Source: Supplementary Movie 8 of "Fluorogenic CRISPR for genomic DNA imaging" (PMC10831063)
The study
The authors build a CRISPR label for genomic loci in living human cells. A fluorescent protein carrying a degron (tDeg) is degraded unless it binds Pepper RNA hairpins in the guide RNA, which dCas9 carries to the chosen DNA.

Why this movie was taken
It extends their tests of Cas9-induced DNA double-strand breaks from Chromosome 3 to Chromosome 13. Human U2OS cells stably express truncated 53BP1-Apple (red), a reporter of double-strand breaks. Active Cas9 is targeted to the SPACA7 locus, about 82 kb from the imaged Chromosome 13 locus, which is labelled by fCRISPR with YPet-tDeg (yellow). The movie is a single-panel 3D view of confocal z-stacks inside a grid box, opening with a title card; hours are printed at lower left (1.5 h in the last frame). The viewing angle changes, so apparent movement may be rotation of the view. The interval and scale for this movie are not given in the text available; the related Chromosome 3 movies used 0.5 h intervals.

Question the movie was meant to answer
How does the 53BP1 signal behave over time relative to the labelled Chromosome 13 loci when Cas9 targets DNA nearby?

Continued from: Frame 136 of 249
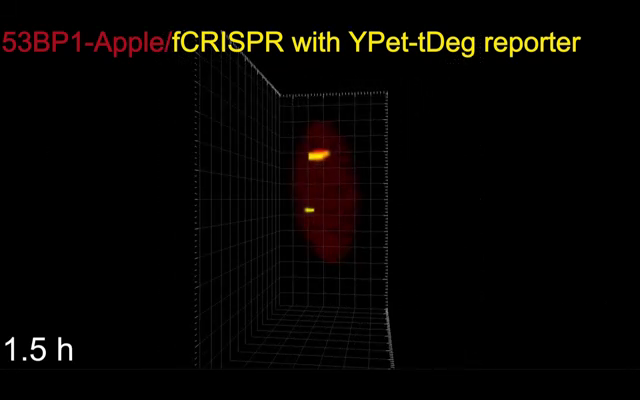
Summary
In this U2OS nucleus, YPet-tDeg survives where Pepper-bearing guides hold it on DNA, marking two Chromosome 13 copies. Active Cas9 targets SPACA7, about 82 kb away. Truncated 53BP1-Apple reports breaks by leaving its diffuse pool and binding chromatin modified around damage, as established in other work (PMC7666136).

At 0.0 h the reporter was diffuse from every angle. By 0.5 h a compact 53BP1 focus lay beside the larger YPet-tDeg spot, probably because Cas9 had cut SPACA7 on that copy. The focus persisted at 1.0 h, overlapping the locus more closely, and at 1.5 h as a fringe and blended signal. The remaining time points, which follow the last note, show the response ending: 53BP1 was still at the locus at 2.0, 2.5 and 3.0 h with progressively less signal standing clear of YPet-tDeg, and none was detectable at 3.5 h, where the authors label the nucleus "53BP1 resolution". Both YPet-tDeg spots remained. The copy near the nuclear rim never showed a focus. Narrowing of the nucleus and side-switching of loci came from rotation of the view.

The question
The movie answers it for one nucleus. 53BP1 was absent from both loci at 0.0 h (frames 30–52), appeared beside one by 0.5 h (frames 58–81), stayed through 1.0 h (87–109), 1.5 h (115–136), 2.0 h (143–164), 2.5 h (170–192) and 3.0 h (198–220), and was gone at 3.5 h (226–247). The visible response therefore lasted at least 2.5 h and less than 3.5 h. The 53BP1 signal separable from YPet-tDeg fell to about 60% of its 0.5 h value at 1.0–1.5 h, 40% at 2.0 h and 26% at 3.0 h; these are rough, because overlap and display saturation hide some of it. The loss at 3.5 h is firmer: the locus then showed no more 53BP1 than the undamaged-looking rim copy, while the nucleoplasm was about as bright as at 0.5 h, when the focus was obvious. Rotation shows close proximity in depth, within axial blur and coarse focal planes.

Loss of 53BP1 is what completed repair would produce, but without sequencing or an uncut control it does not prove rejoining, show that Cas9 caused the break, or separate one slow repair from several cut-and-repair cycles.

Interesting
The two copies responded differently from 0.5 to 3.0 h. The rim copy may be less accessible, lack an intact target, or be repaired between samples. I am confident of the visible difference, not its cause. In the companion Chromosome 3 movie, too, only one of three copies recruited 53BP1 at first, and it cleared by 2.5 h, so unequal responses between copies are not peculiar to this locus. Image many nuclei more often, with a lamina marker and allele-specific sequencing.

The gap between focus and locus was wide at 0.5 h, narrow at 1.0 h and intermediate at 1.5 h. A fixed channel offset cannot do this, so the repair domain and labelled site probably moved relative to each other, though overlap may exaggerate the change. Faster, finely sectioned imaging with registration beads would test it.

The rim copy's YPet-tDeg spot shrank and dimmed at 1.0 h, regained its size by 2.0 h, and shrank again at 3.0 h before recovering. The locus was therefore not lost; shifts between focal planes are likelier than repeated loss of guides, but I am unsure. This also weakens any link between spot size and cutting: face-on at 0.0 h the responding copy was only about 15% brighter in total. Relate spot intensity to focus formation across cells.

YPet-tDeg persisted beside 53BP1 throughout, so the nearby break did not permanently strip the label. One label cannot report separation of broken ends; labelling both flanks of the cut and imaging RPA would.

